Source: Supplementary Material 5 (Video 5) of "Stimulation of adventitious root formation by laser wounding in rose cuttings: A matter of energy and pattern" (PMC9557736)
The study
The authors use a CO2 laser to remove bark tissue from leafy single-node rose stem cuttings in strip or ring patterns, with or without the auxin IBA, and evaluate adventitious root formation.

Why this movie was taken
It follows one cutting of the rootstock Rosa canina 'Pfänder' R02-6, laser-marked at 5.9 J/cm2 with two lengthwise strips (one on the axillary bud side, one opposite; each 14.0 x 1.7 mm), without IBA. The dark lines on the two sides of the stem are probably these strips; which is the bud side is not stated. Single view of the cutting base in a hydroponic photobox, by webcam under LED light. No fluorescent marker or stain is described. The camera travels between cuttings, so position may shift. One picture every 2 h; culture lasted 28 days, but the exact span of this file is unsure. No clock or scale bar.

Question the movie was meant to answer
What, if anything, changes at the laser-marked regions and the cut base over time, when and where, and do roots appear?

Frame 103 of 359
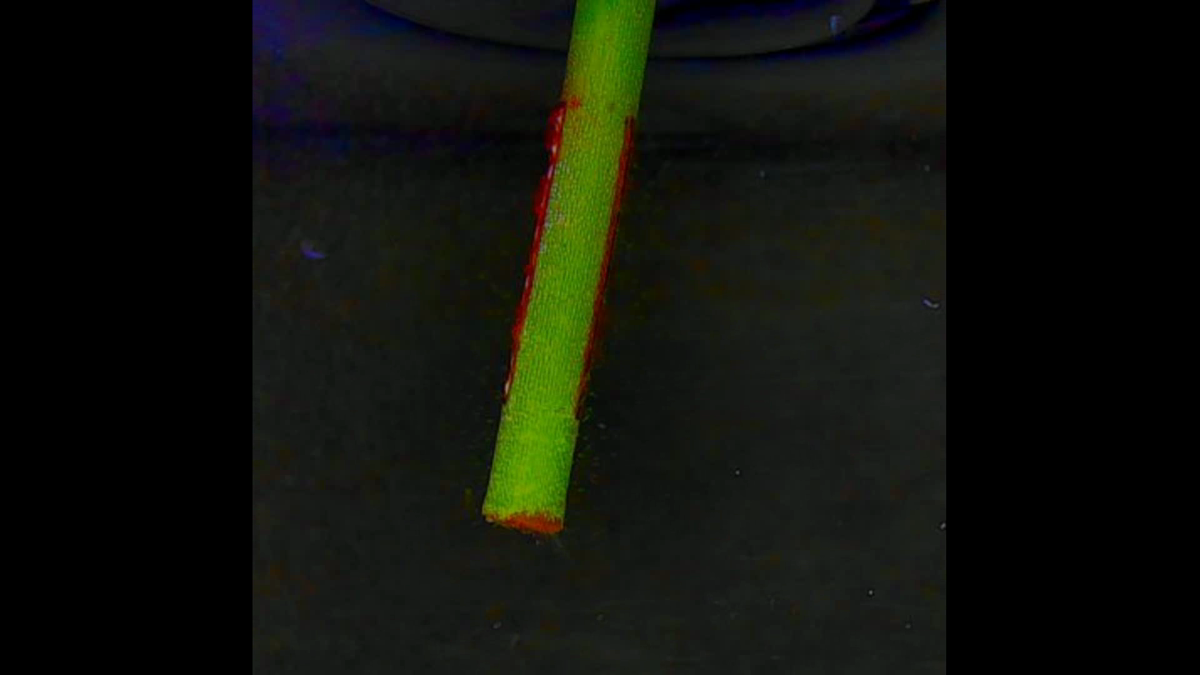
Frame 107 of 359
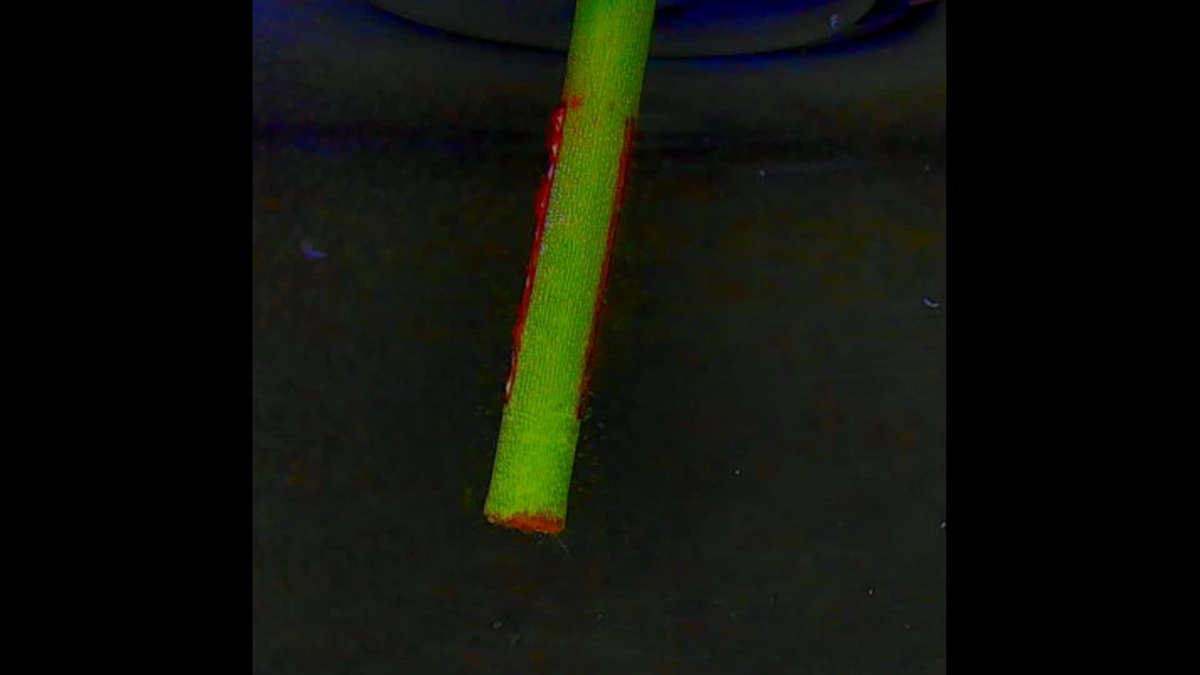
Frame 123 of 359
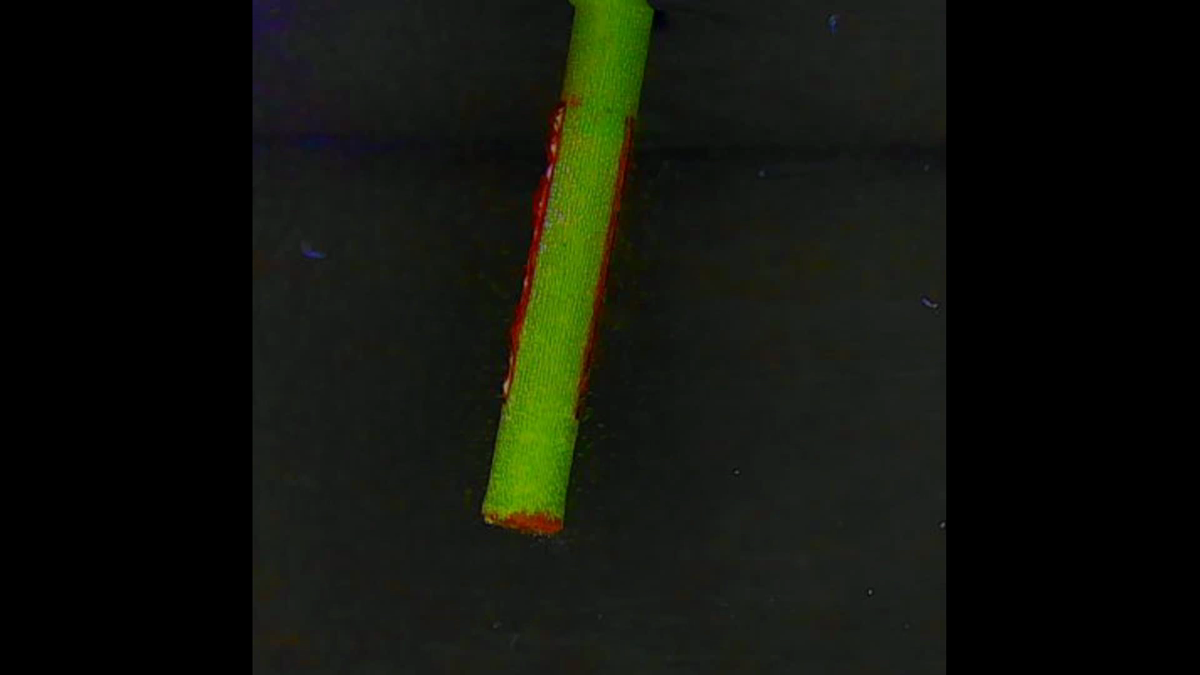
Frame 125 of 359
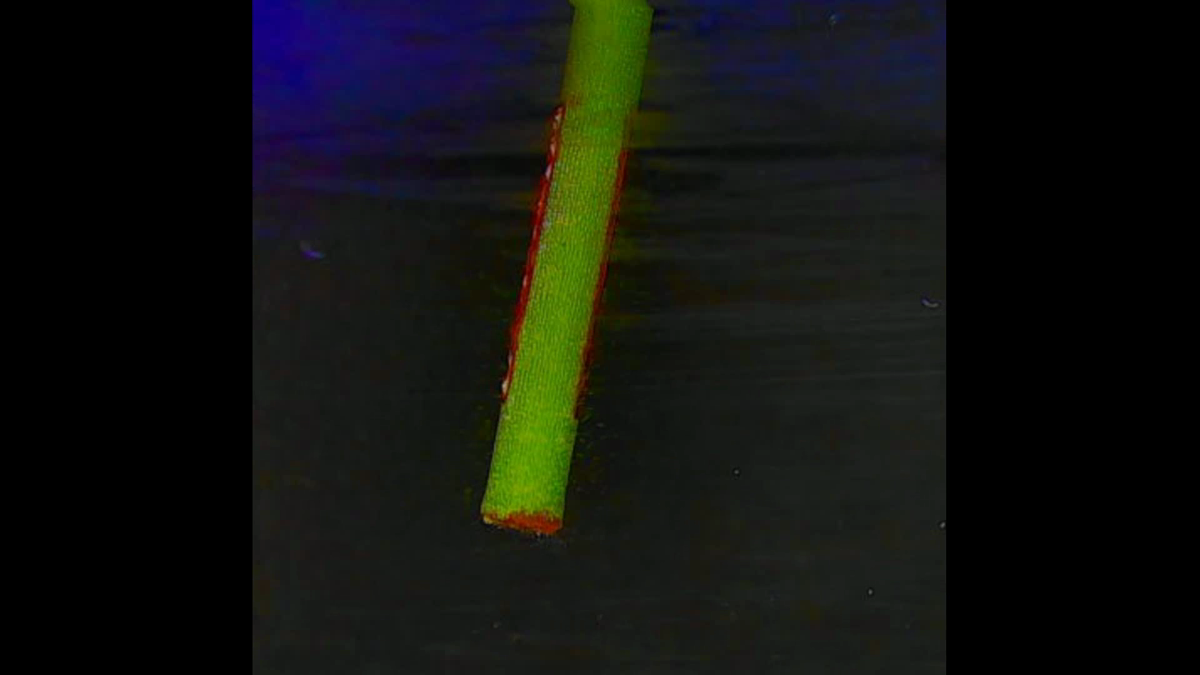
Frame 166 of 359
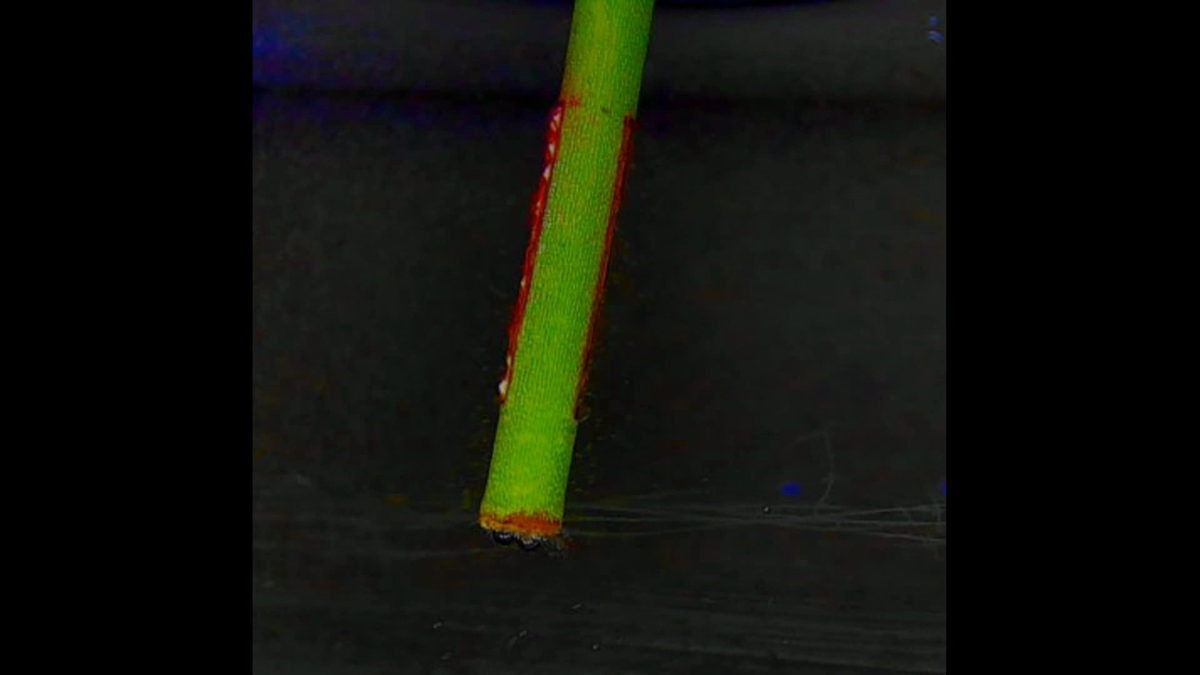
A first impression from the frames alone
The main outgrowth forms at the basal end of the strip and slows while staying rounded. Seen: a pale fleck becomes a rounded, protruding knob; the earlier notes estimate about 0.2 mm² at frame 166, 0.33 at 219, 0.4 at 256 and 0.5 at 359, so growth per day falls. No tip forms. Known: interrupted downward phloem transport often favours callus on the leafward margin of a wound. Inference: the opposite polarity here suggests sugars and auxin pass around the strip and reach its lower end, or that more cambium survived there. An arrested root primordium covered by callus cannot be excluded.

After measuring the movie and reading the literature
Basal white lump is one of several calluses
On one of two laser strips of one rose cutting, a white lump grows at the lower end, but the same strip swells first at its leafy end and bulges there at least as far by the last frame, so this movie does not show reversed growth polarity.

No section, depth, hormone or replicate test can be run from this movie, so the cause of the knob is untested.

The first reader saw a pale knob at the cut-side end of the left laser strip, called it the main outgrowth, and read it as opposite to the usual leafward polarity of wound callus.

The knob is real, in 1 of 2 strips of this cutting. After registration it appears near frame 95 and reaches 0.41 mm2 of white area at frame 359, or 0.58 with yellow tissue, standing 0.64 mm beyond the intact outline. It stays rounded and no root emerges.

Whether it is the main outgrowth depends on the measure. Pale and yellow tissue favours the base (0.88 against 0.40 mm2 in the upper third), and near frames 228-240 the knob is marginally the taller. Total non-green area and final protrusion favour the leafward end (3.19 against 2.69 mm2; peaks 0.75 against 0.64 mm). Swelling begins leafward, around frames 40-52, and last at the base, around 107-192, with one middle-lower bin out of order. Part of the leafward swelling shrinks between frames 87 and 166 before growing again, so not all of it need be callus, and that end lies near the water surface. Still, a claim of reversed polarity does not survive.

The slowing is weak. White area rises at 0.0017-0.0022 mm2 per frame to frame 295; the lower later rate spans a lighting change. Linear size does slow. Only about 209 of 359 frames are distinct, so no rate per day can be given.

No other movie repeats the knob (0 of 3). Video 6, the same rootstock with IBA, has a small early pale fleck at the lower end of one strip, so 2 of 4 R. canina strips have one; this leaves some room for a basal bias. Videos 7 and 8 show callus along the visible strips (by eye).

The paper reports callus at the wounds of this cutting from day 4 and no roots. Supplementary Image_10 shows a strip covered by globular outgrowths. Fig 9A shows roots, in another genotype with IBA, favouring the lower wound region; it does not plot callus.

I conclude, for this one strip, that patchy wound callus is the best account (about 70%); uneven surviving tissue as its cause is inference. A basal auxin or sugar effect (about 15%) and an arrested primordium (about 10%) remain open.

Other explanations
1. Basal accumulation of auxin or sugars within the strip (about 15%). For: white and pale/yellow area are basal; lower-end fleck in 2 of 4 R. canina strips; Fig 9A has more roots in the lower than the upper wound region in Tan09283 with IBA, and roots formed sporadically in the lower wound region of opposite-bud strips. Against: swelling starts leafward; partner strip has no knob; a lengthwise strip interrupts little downward flow (inference). Hormones and sugars are not measured here.
2. Arrested root primordium under callus (about 10%). For: rounded, pale; Image_10 D may show organised tissue in such lobes. Against: no tip by frame 359; the paper reports no root in this video and low rooting without IBA. Sections would be needed.
3. Artefact of lighting, colour mapping or frame copies (about 5%). Lighting changes the white-area curve at 300-343, but the outline protrusion persists and is less dependent on colour.
Shallower laser damage at the lower end is a sub-case of the best account and is untestable here.

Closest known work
Nearest: PMC9557736 (source, opened). Same cutting; reports callus at the wounds without roots, shows globular strip callus (Image_10), and plots a lower-wound bias of roots in another genotype with IBA. Left as new: only where and in what order the strip swells, in one strip.
PMC11682910 (opened, passages): R. canina 'Pfänder' laser strips; callus and new vascular tissue at 40 days; lower sucrose in wounded sections, IAA higher on the leaf-bud side. The passages read do not compare strip ends.
PMC12283381 (opened, passages): water availability at wounds shifts auxin maxima and callus versus root fate in Arabidopsis and tomato; no rose, no strip.
PMC11350080 (found, not opened): imaging and histology of rooting in rose cuttings.
Leafward wound callus after phloem interruption is textbook knowledge; no open paper testing it on strips was found.

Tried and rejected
First rotation had the wrong sign; one script ran out of memory; one failed on a missing module; all redone. Frames 1-2 misregister, so measurements start at frame 20 or 25. White area alone was rejected as a measure of outgrowth: it follows lighting at 300-343 and misses red and yellow tissue. Onset was tested at three thresholds. Right-strip outline is partly hidden, so its onsets are weak. Growth per day was rejected because the clock is unknown. Position in the other movies was judged by eye, not measured.

